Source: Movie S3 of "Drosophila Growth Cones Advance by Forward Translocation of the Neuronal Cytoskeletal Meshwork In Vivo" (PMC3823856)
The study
The authors follow mitochondria in growing Drosophila axons, in culture and in living embryos. Mitochondria that are docked, rather than being carried by fast transport, serve as markers for whether the underlying cytoskeleton moves or is stationary.

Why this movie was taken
It is the live-embryo example, showing the aCC motor neuron in a stage 16 embryo, in the region of muscles 1 and 2. The pan-neuronal driver elav-Gal4 expresses myr-tdTomato (red, neuronal plasma membranes) and mitoGFP (green, mitochondria), so other nearby neurons can also be labelled. The matching figure uses an embryo heterozygous for dmiro B682, which was used to increase the number of docked mitochondria; the movie caption gives no genotype, so this is likely but not certain. Single merged colour panel. Swept field confocal, maximum projection of up to 20 planes 0.7 µm apart, one time point every 2 min. No clock or scale bar is visible in the two frames supplied.

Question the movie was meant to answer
During axon outgrowth in the embryo, what do mitochondria in the growth cone and distal axon do relative to the growth cone and the surrounding tissue?

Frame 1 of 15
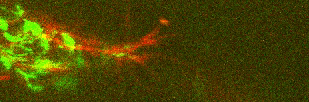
The aCC motor axon is extending through the dorsal body wall near muscles 1 and 2, led by a growth cone that explores with actin-based protrusions while microtubules fill the axon behind it. Kinesin and dynein carry mitochondria along those microtubules, partly through the adaptor Miro, and other mitochondria stay docked to the cytoskeleton. If the axon lengthens only by assembly at its tip, docked mitochondria should hold their place relative to the tissue as the growth cone leaves them behind; if the cytoskeletal framework itself moves forward, they should advance with it. Reduced Miro, likely here, would leave more of them docked.

At the start, myr-tdTomato outlines an axon that ends in a forked growth cone, with a longer and a shorter branch and a separate membrane spot beyond the longer one, perhaps joined to it by a process too thin to resolve. MitoGFP marks a few small, elongated mitochondria in the distal axon, notably at the fork and the base of the shorter branch, while the leading membrane has little signal. The large mitochondrial masses behind curve around dark, nucleus-like spaces, so they probably belong to neighbouring cell bodies, perhaps dorsal sensory neurons, since the aCC soma lies in the CNS. One frame cannot show which mitochondria are docked.

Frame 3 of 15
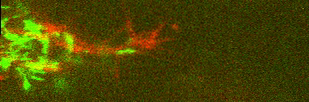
The growth cone reshapes from a fork into one broader cone, losing one branch while the other advances. Over about four minutes the shorter branch fades and then disappears, while membrane accumulates at the longer branch, which now bears several thin, filopodium-like processes. Actin probably disassembled in the lost branch while adhesion and protrusion favoured the other, although the branch could also have merged with its neighbour or left the imaged volume. The separate membrane spot shifts forward at each time point, consistent with its being the tip of an extending process.

The mitochondria at the fork now form a longer, brighter streak at the base of the cone. Its front edge moves forward clearly, its rear edge only slightly, while the nearby cell-body mitochondria stay roughly in place, so tissue drift is an unlikely cause. The streak passes through a two-part stage, so two mitochondria may have aligned, or one stretched or came into focus; bulk advance of the cytoskeleton is not yet established.

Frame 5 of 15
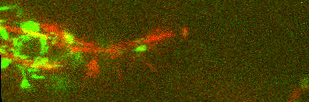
The growth cone narrows and advances, and the mitochondrion at its base moves forward with it. Side filopodia fade as the membrane gathers into a single tapered cone, probably because actin protrusion is now favoured along one path. The isolated membrane spot moves forward and then nearly stalls, so the cone closes some of the gap.

The whole mitochondrial streak first shifts forward; then its front almost stops while its rear draws up. Earlier, mainly the front moved, so rear advance now makes simple stretching a weaker explanation. Its centre travels less than half the width of a nearby cell body in four minutes, much slower than uninterrupted fast transport, while the cell bodies stay nearly in place. That fits a docked mitochondrion riding on advancing cytoskeleton, though short transport runs, contraction or tilting could contribute.

Farther back, a thin side process gives way to a broad membrane patch, either an axonal protrusion or part of another labelled neuron.

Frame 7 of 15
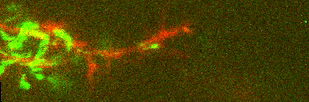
The growth cone fills the path its leading process has already opened. Membrane extends up to the formerly isolated spot, which barely moves, so by the end the cone reaches it without a visible gap. This supports the earlier guess that the spot was the tip of a thin process. Adhesion there probably holds the tip while cytoplasm and cytoskeleton advance behind it.

The mitochondrion at the cone base moves in steps: it almost pauses for two minutes, while a dim companion that was already faintly present beside it brightens, then advances by about a third of a nearby cell body's width in the next two. Cell bodies stay roughly in place, so tissue drift does not explain this. The step still fits forward cytoskeletal movement, but the fainter companion signal remains behind. Local stretching of the axon or a short motor-driven run of one mitochondrion could explain that divergence. Nearer the side process, another bright mitochondrion appears in the shaft and has almost gone two minutes later, as a transported one would, although it may have passed out of focus.

Farther back, the broad membrane patch narrows into a branched process that meets the axon, making a side branch more likely, though a crossing neurite remains possible.

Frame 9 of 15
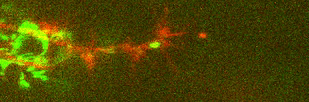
The growth cone switches from filling its path to exploring, and bulk advance pauses while the tip pushes on. The broad membrane that had reached the leading spot thins strongly and gathers into a compact core with thin processes pointing forward and sideways; the forward process keeps roughly the reach the cone had before. The gap therefore reopens mainly because the spot advances by nearly half a cell body's width, not because the cone retracts. The earlier idea that adhesion was holding the tip now fits only a brief pause. Continued actin protrusion while central material stays back could explain this, probably with a connecting process too thin to resolve, although a link is not proven.

The mitochondrion at the cone base barely moves, as expected if it is docked to a cytoskeleton that has paused too. The fainter mitoGFP signal behind it draws level, then the two become one broader spot. That catch-up argues against steady stretching between them and favours short-range transport or local contraction, though overlap in projection may make them look merged.

Farther back, the side branch lengthens, then shortens, and a new membrane swelling with a thin process forms just behind the mitochondrion, so the shaft also remains protrusive.

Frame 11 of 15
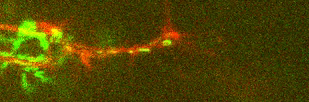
The growth cone resumes bulk advance, and the mitochondrion at its base goes with it. In the first two minutes, the compact membrane core and this mitochondrion both step forward by roughly a third of a nearby cell body's width; both then nearly stop. The cell bodies wobble slightly but show no comparable net displacement, so the coupling fits a docked mitochondrion carried by advancing cytoskeleton, though a short motor-driven run remains possible.

Behind it, several discrete mitochondria now line the shaft. The brightest appears within two minutes, then creeps forward while the leading mitochondrion barely moves. Its sudden appearance suggests delivery by fast transport, or separation from the earlier merged spot, and its later creep could be slow cytoskeletal movement or local shortening. Missing positions between time points leave its origin uncertain.

The swelling behind the leading mitochondrion withdraws and the shaft becomes slender, consistent with consolidation of growth cone into axon. The distant membrane spot advances, then fades almost completely, either thinning or leaving the imaged volume.

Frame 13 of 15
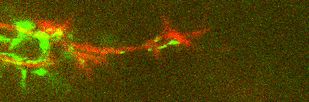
The growth cone first regroups, then advances again, and mitochondria move up into its base. For two minutes the membrane core spreads around a thick sideways process and the leading mitochondrion holds its place. Then the cone broadens forward and sends out a distinct leading process, probably by actin protrusion, while that mitochondrion advances by about a fifth of a nearby cell body's width. The cell bodies show no matching forward shift, so this again fits slow cytoskeletal advance. The distant membrane spot stays very dim but keeps edging forward, so it has not disassembled.

The mitochondria do not all move as one unit, however. The bright one behind creeps forward; by the end a narrow streak lies close behind the leader, with smaller spots nearby. It may have caught up by a short transport run, or the leader may have divided or separated. Most small shaft mitochondria disappear within two minutes, suggesting fast transport or loss of focus.

New side processes on the shaft show that its earlier slimming was not lasting consolidation. Farther back, the membrane resolves into two strands, one leading into the side branch. That revives the possibility that the branch belongs to a second neurite beside aCC, perhaps RP2, which runs parallel to it in Movie S2 of the same study.

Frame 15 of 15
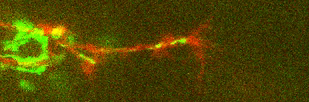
The growth cone forks again after the material behind it moves up. In the first two minutes it loses most of its thick sideways process, and the leading mitochondrion advances by about a fifth of a nearby cell body's width while the membrane core lags. The mitochondrion then almost stops, and membrane builds up ahead of it and splits into two diverging processes, probably by renewed actin protrusion. Cell bodies show no matching advance, so this again fits docked mitochondria on stepwise-advancing cytoskeleton, though a short motor-driven run cannot be excluded.

Behind the leader, one mitochondrial spot stays roughly in place or slips back slightly, so the distal axon is not moving as one rigid unit. The leader itself becomes a narrow tail joined to a rounder front, by shape change or overlap with another mitochondrion.

The distant membrane spot brightens again a little farther forward, in line with its earlier faint track, then is lost from view; its dimming was therefore more likely a change of depth or thickness than disassembly. Farther back, a mitochondrion brightens and lengthens step by step where the second strand enters the side branch, fitting gradual arrival by transport or a long mitochondrion coming into focus. The gap between the two strands is now clear, so branch and aCC axon may be separate neurites.

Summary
An axon lengthens when its growth cone explores with actin-based protrusions and the microtubule-rich material behind follows, by tip assembly, bulk advance or both. Here the aCC growth cone advances unevenly over 28 min. A fork at 0 min resolves into a single cone by 4–8 min, which fills the path toward a separate leading membrane spot by about 12 min. By 16 min the filled path has thinned to a fine process ahead of a compact, exploring core while the spot moves on; the core advances again by 20 min, and the cone forks once more at 28 min. A mitochondrion at the cone base advances in steps throughout, covering about 1.7 widths of a nearby cell body, slightly more than the roughly 1.4 widths gained by the cone's membrane front, while that cell body stays roughly in place. Other mitochondria appear, vanish, creep or catch up, so transport or focus changes probably overlie the slow advance. The axon behind becomes longer and, in places, thinner, but its side protrusions come and go, so it is not simply consolidating.

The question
Partly answered. The leading mitochondrion stays near the growth cone base and is not left behind: it advances with the cone relative to nearby cell bodies, and ends somewhat closer to the membrane front than it began (frames 1, 5, 9, 11 and 15). It pauses when bulk advance pauses around frame 9 and moves again by frame 11, although it and the membrane core are not always in step. This favours forward movement of the cytoskeletal framework over growth by tip assembly alone. In cultured chick neurons, docked mitochondria do track the forward movement of axonal microtubules, moving slightly faster than they do (PMC5544698). It is not conclusive here: docking is inferred, two-minute sampling can hide short transport runs or swapped mitochondria, and projection hides depth. In zebrafish retinal axons in vivo, few mitochondria are stationary, and the main growth cone cluster lags during extension and later catches up (PMC6751374), so staying near an advancing cone does not by itself prove docking. More proximal mitochondria do not all advance together. Muscle is unlabelled, so substrate position is inferred from cell bodies and an out-of-focus mitoGFP patch beside the shaft, which shows no net forward movement; blank edges in early frames suggest the images were aligned to the tissue, so motion is known only relative to it.

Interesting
1. The side branch stays near its original position while the leading mitochondrion moves away, roughly doubling their separation between frames 5 and 15. The intervening axon may stretch or add material along its length. Fairly unsure, because from about 22 min the branch appears to lie on its own strand and could be another neuron, perhaps RP2, which runs beside aCC in Movie S2. Single-cell labelling and photobleached marks on microtubules would test this.

2. The isolated membrane spot repeatedly leads the cone, which reached it around frame 7 before the gap reopened. Its faint track continues forward to 26 min, and its total advance is similar to that of the leading mitochondrion. It could be the tip of a thin pioneering process, or a fragment or another cell. Fairly unsure. Brighter aCC-only membrane and actin labels, with laser cutting in the gap, would test continuity.

3. A mitochondrion is visible in the side branch by 24 min, and brightens and lengthens by 28 min, after the branch had persisted for many minutes. It may support branch maintenance or simply have been captured there. Low confidence, because it could have come into focus and the branch may not be aCC's. Photoconverted mitochondria imaged every few seconds would reveal arrival; local mitochondrial inactivation would test need.

